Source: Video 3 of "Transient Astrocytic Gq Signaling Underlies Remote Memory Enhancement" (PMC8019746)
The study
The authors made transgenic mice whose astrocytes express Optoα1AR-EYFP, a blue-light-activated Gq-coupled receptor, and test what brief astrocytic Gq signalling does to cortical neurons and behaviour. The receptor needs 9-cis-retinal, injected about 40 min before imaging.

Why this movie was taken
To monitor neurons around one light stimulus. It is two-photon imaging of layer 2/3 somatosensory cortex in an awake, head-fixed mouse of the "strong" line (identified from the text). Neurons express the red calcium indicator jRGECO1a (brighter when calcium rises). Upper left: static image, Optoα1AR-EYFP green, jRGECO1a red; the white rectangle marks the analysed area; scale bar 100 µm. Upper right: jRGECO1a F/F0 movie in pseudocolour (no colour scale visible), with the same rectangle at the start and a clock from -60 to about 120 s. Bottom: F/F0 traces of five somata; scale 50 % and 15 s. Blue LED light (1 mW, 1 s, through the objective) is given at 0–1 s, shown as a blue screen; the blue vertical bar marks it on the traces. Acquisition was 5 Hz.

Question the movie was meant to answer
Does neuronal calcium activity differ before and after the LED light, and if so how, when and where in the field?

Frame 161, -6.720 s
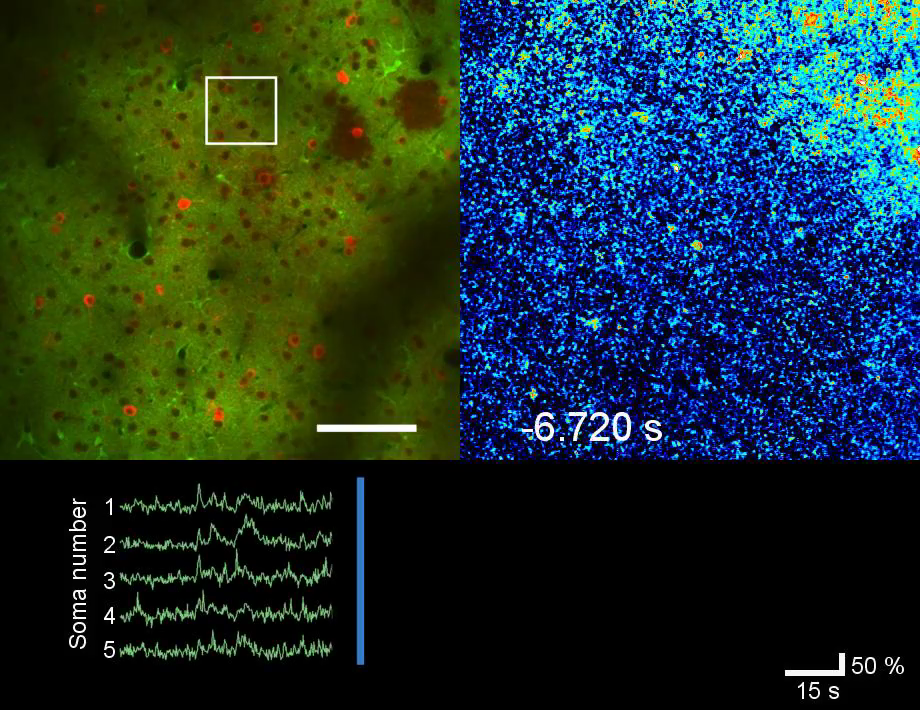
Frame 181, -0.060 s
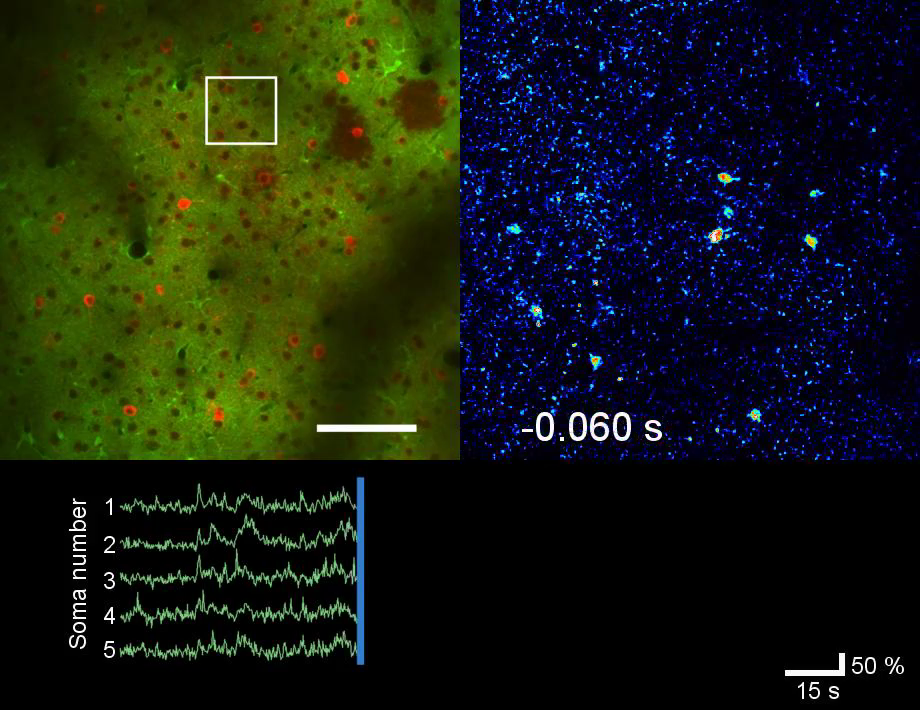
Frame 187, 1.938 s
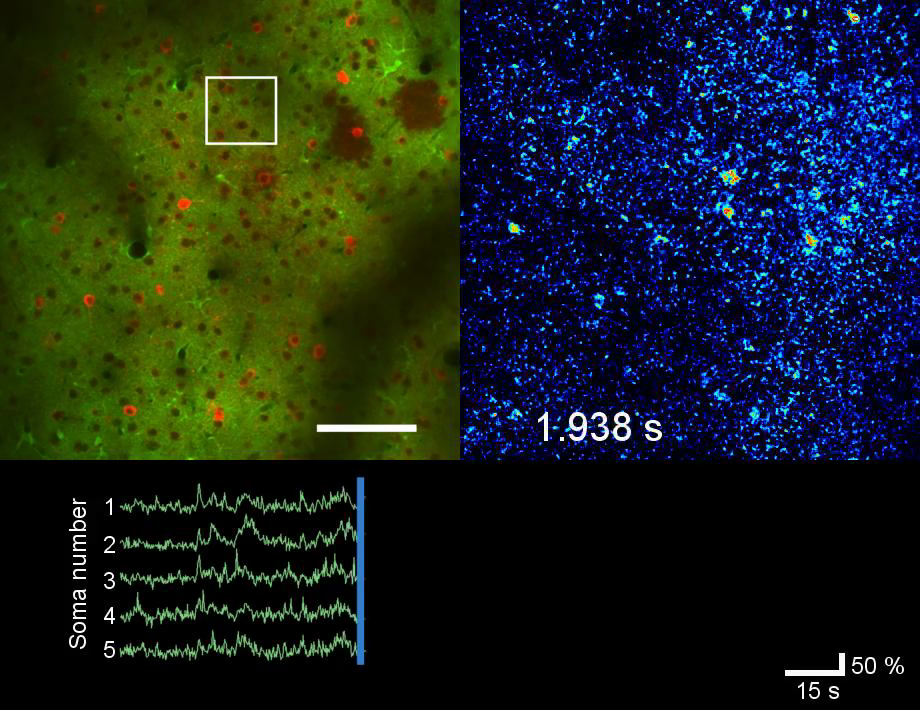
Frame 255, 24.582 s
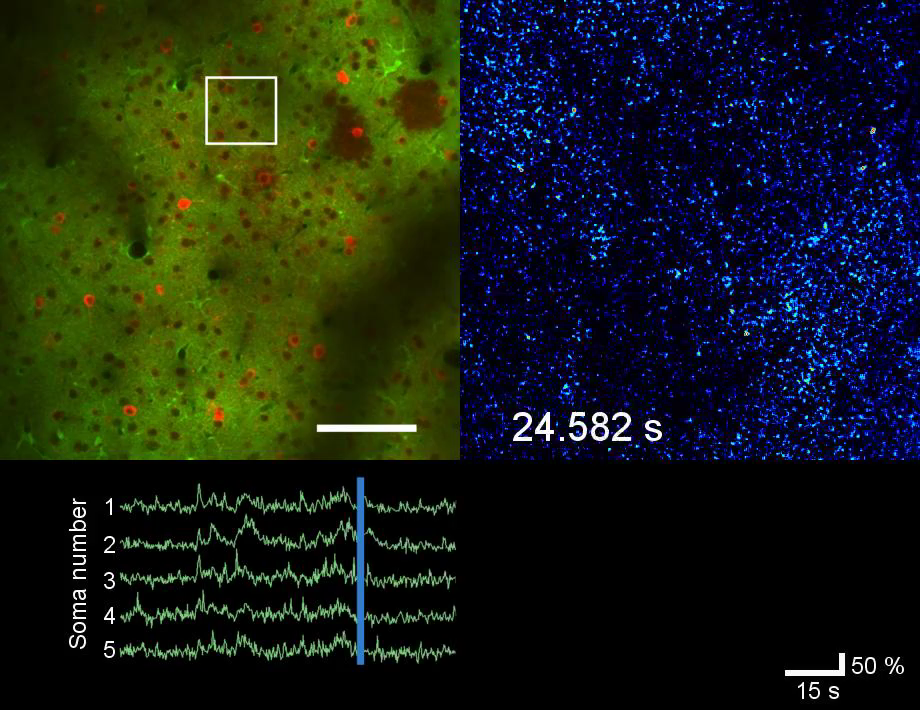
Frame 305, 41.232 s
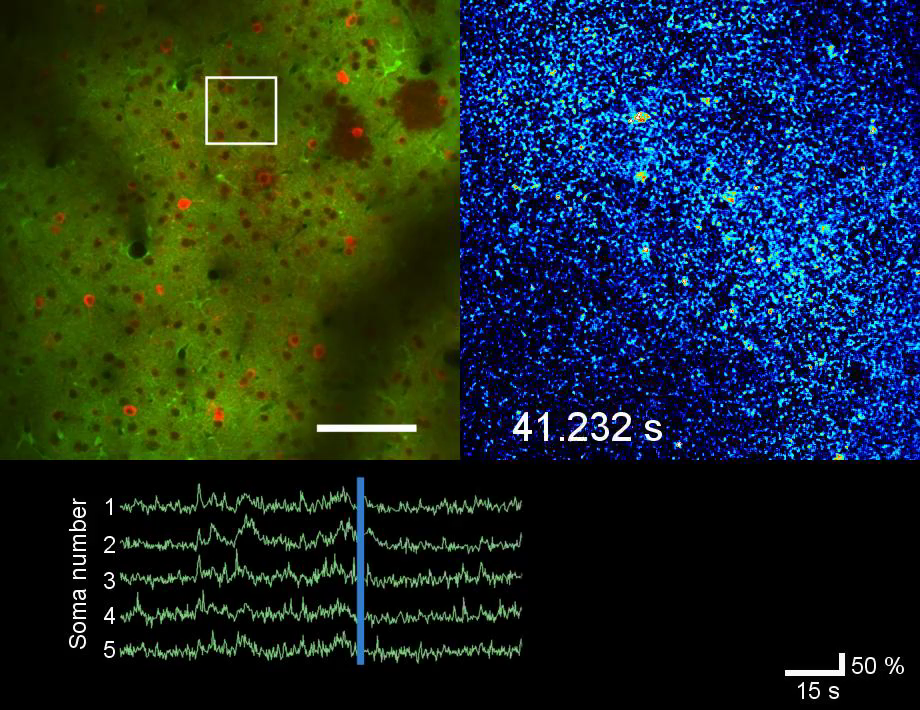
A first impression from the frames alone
Neurons enter the deepest quiet of the movie after light, without a preceding network excitation. Seen: after a weak regional rise near 2 s, neuropil jRGECO1a becomes nearly silent by 5-6 s, and the five somata average about 4-5 % below their quiet pre-light level. No pre-light pause was as complete, and the later 81-97 s lull was shallower. Inference: astrocytic Gq signalling may suppress tonic or shared synaptic drive, since the delay fits IP3 and calcium signalling rather than direct light action. The quieting began before the flash, and bleaching, blue-light effects on jRGECO1a or lower arousal could contribute.

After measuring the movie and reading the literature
Neurons fall quiet seconds after astrocytes are light-activated
Seconds after a blue flash meant to activate astrocytes, mouse cortical neurons are quieter for about ten seconds than at any time in the minute before; the paper itself reports and controls for this effect, but this single trial had begun to quieten before the flash and has a nearly equal lull later without light.

The cause cannot be tested in this movie. It is one trial, and no neuronal movie without receptor, without retinal or with shifted light timing is available.

What is seen: after the flash the network becomes quieter than at any time in the minute before. The active fraction of the field is 0.143 at 5-15 s against 0.242 in the quietest earlier ten seconds, and this holds in 16 of 16 field blocks and at 6 of 6 display cut-offs. The five somata average 4.7 % below their early level, about 3.4 % below the calmest early stretch.

Several measurements go against the first reading. "Deepest of the movie" is true in only 8 of 16 blocks; a lull near 57 s, with no light, is deeper across the left half and nearly tied overall (0.137 against 0.124 for five seconds). Only 3 of 5 somata fall below every pre-light window and 2 of 5 reach their minimum; one trace could not be judged. Activity was falling before the flash. "No preceding excitation" is not supported: a burst peaks at -5.7 s, light-time frames are blanked, and when the image returns activity is higher than just before light in 16 of 16 blocks. Blue light transiently brightens jRGECO1a (PMC4846379), so that rise cannot be assigned.

Does the quiet follow astrocytes? In Video 2, at the same power, astrocytic calcium is absent at 2 s and widespread by 5 s, and sustained neuronal quiet begins near 4 s. Those mice were anaesthetised and of another line. A post-burst lull is the main rival: 1 of 7 burst peaks away from the light is followed by comparable quiet, 6 are not. Bleaching is excluded, because activity regains its pre-light mean in the second minute.

The source paper already states the finding. The Video 3 caption reports the decrease across the field and Figure 2A plots it. Seven transgenic mice fall to 83 % of pre-light somatic variability, eight wild-type mice do not, and an A1 blocker removes the fall. Figure S3 shows no significant change under urethane. Two controls the first reader asked for, receptor-negative mice and A1 block, were thus done. The paper uses one-minute variability, so the level, the delay in seconds and the pre-light state are not quantified.

Conclusion: an effect already in the source paper, illustrated by a trial that is weaker evidence than it looks. Astrocytic Gq probably contributes here (about 70 %, inferred). Loss of a shared tonic drive is untested (about 7 %).

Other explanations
1. Spontaneous post-burst lull. For: burst ended just before light; the burst at 49.9 s is followed by a near-equal low (5-s mean 0.137 against 0.124) without light. Against: 6 of 7 burst peaks away from the light (-40, -36.7, -28.4, 69.9, 74.2, 98.2 s; some closely spaced, so not independent) are followed by minima of only 0.33-0.39. One in seven is not rare: about 20-25 % as sole cause.
2. Blue-light effect on jRGECO1a. Photoswitching gives a transient calcium-independent RISE (PMC4846379). The rise in 16 of 16 blocks at 1.6-2.6 s fits it, though uneven size and bright single somata also fit activity. Wrong sign for the later fall; wild-type mice with the same indicator show no activity loss, but that control is s.d., not mean level. About 5 % for the quiet.
3. Bleaching or focus. Against: soma level back at 25-45 s; second-minute field mean 0.477 equals pre-light 0.475. A slow late left-side brightening suggests mild drift and complicates comparison with late windows. Below 5 %.
4. Lower arousal or a sensory response to the flash. No behaviour in the movie; wild-type mice lack the effect. About 10 % as contributor.

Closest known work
PMC8019746 (source, opened): same movie, effect and proposed mechanism, with wild-type and A1 controls. What is left: only a finer time description (onset near 4 s, 5-15 s trough, rise at 1.6-2.6 s) from one trial; no new biology shown.
PMC12265949 (passages opened): larval zebrafish; noradrenaline gives fast excitation then delayed inhibition through astroglial ATP and adenosine; astroglial activation causes passivity. Same delayed purinergic suppression; other species, A2 receptors on inhibitory circuitry, behaviour readout.
PMC10089924 (abstract; word search in text found nothing): mouse cortical astrocytes signal when arousal-driven activity is reduced.
PMC11142048 (abstract only): noradrenaline suppresses synapses via astrocytes, ATP and A1.
PMC7505657 (abstract only): astrocyte photoactivation and A1 in rat hippocampal memory.
PMC10487464 (passages opened): Opto-Gq astrocytes and blood flow; no neuronal result in passages read.
PMC4846379 (passages opened): jRGECO1a photoswitching.

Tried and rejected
Repeated frames: only the four blanked frames are identical. Bleaching: rejected by recovery. Cut-off dependence: order of windows unchanged at 6 of 6 display levels, but run length does depend on cut-off. Soma s.d. on a seconds scale: did not support the claim, as the lowest 10-s s.d. windows in the plotted somata are at 102-118 s, not after light; soma s.d. over 2-60 s relative to pre-light is 0.89 on average, but soma 3 rises (12.6 to 14.7, digitising steps likely). First scale estimate (26 px) corrected to 23 px. My first version said the other four bursts lacked a lull and that the quiet lasted twice as long; both are now narrowed by a check and by the cut-off comparison.

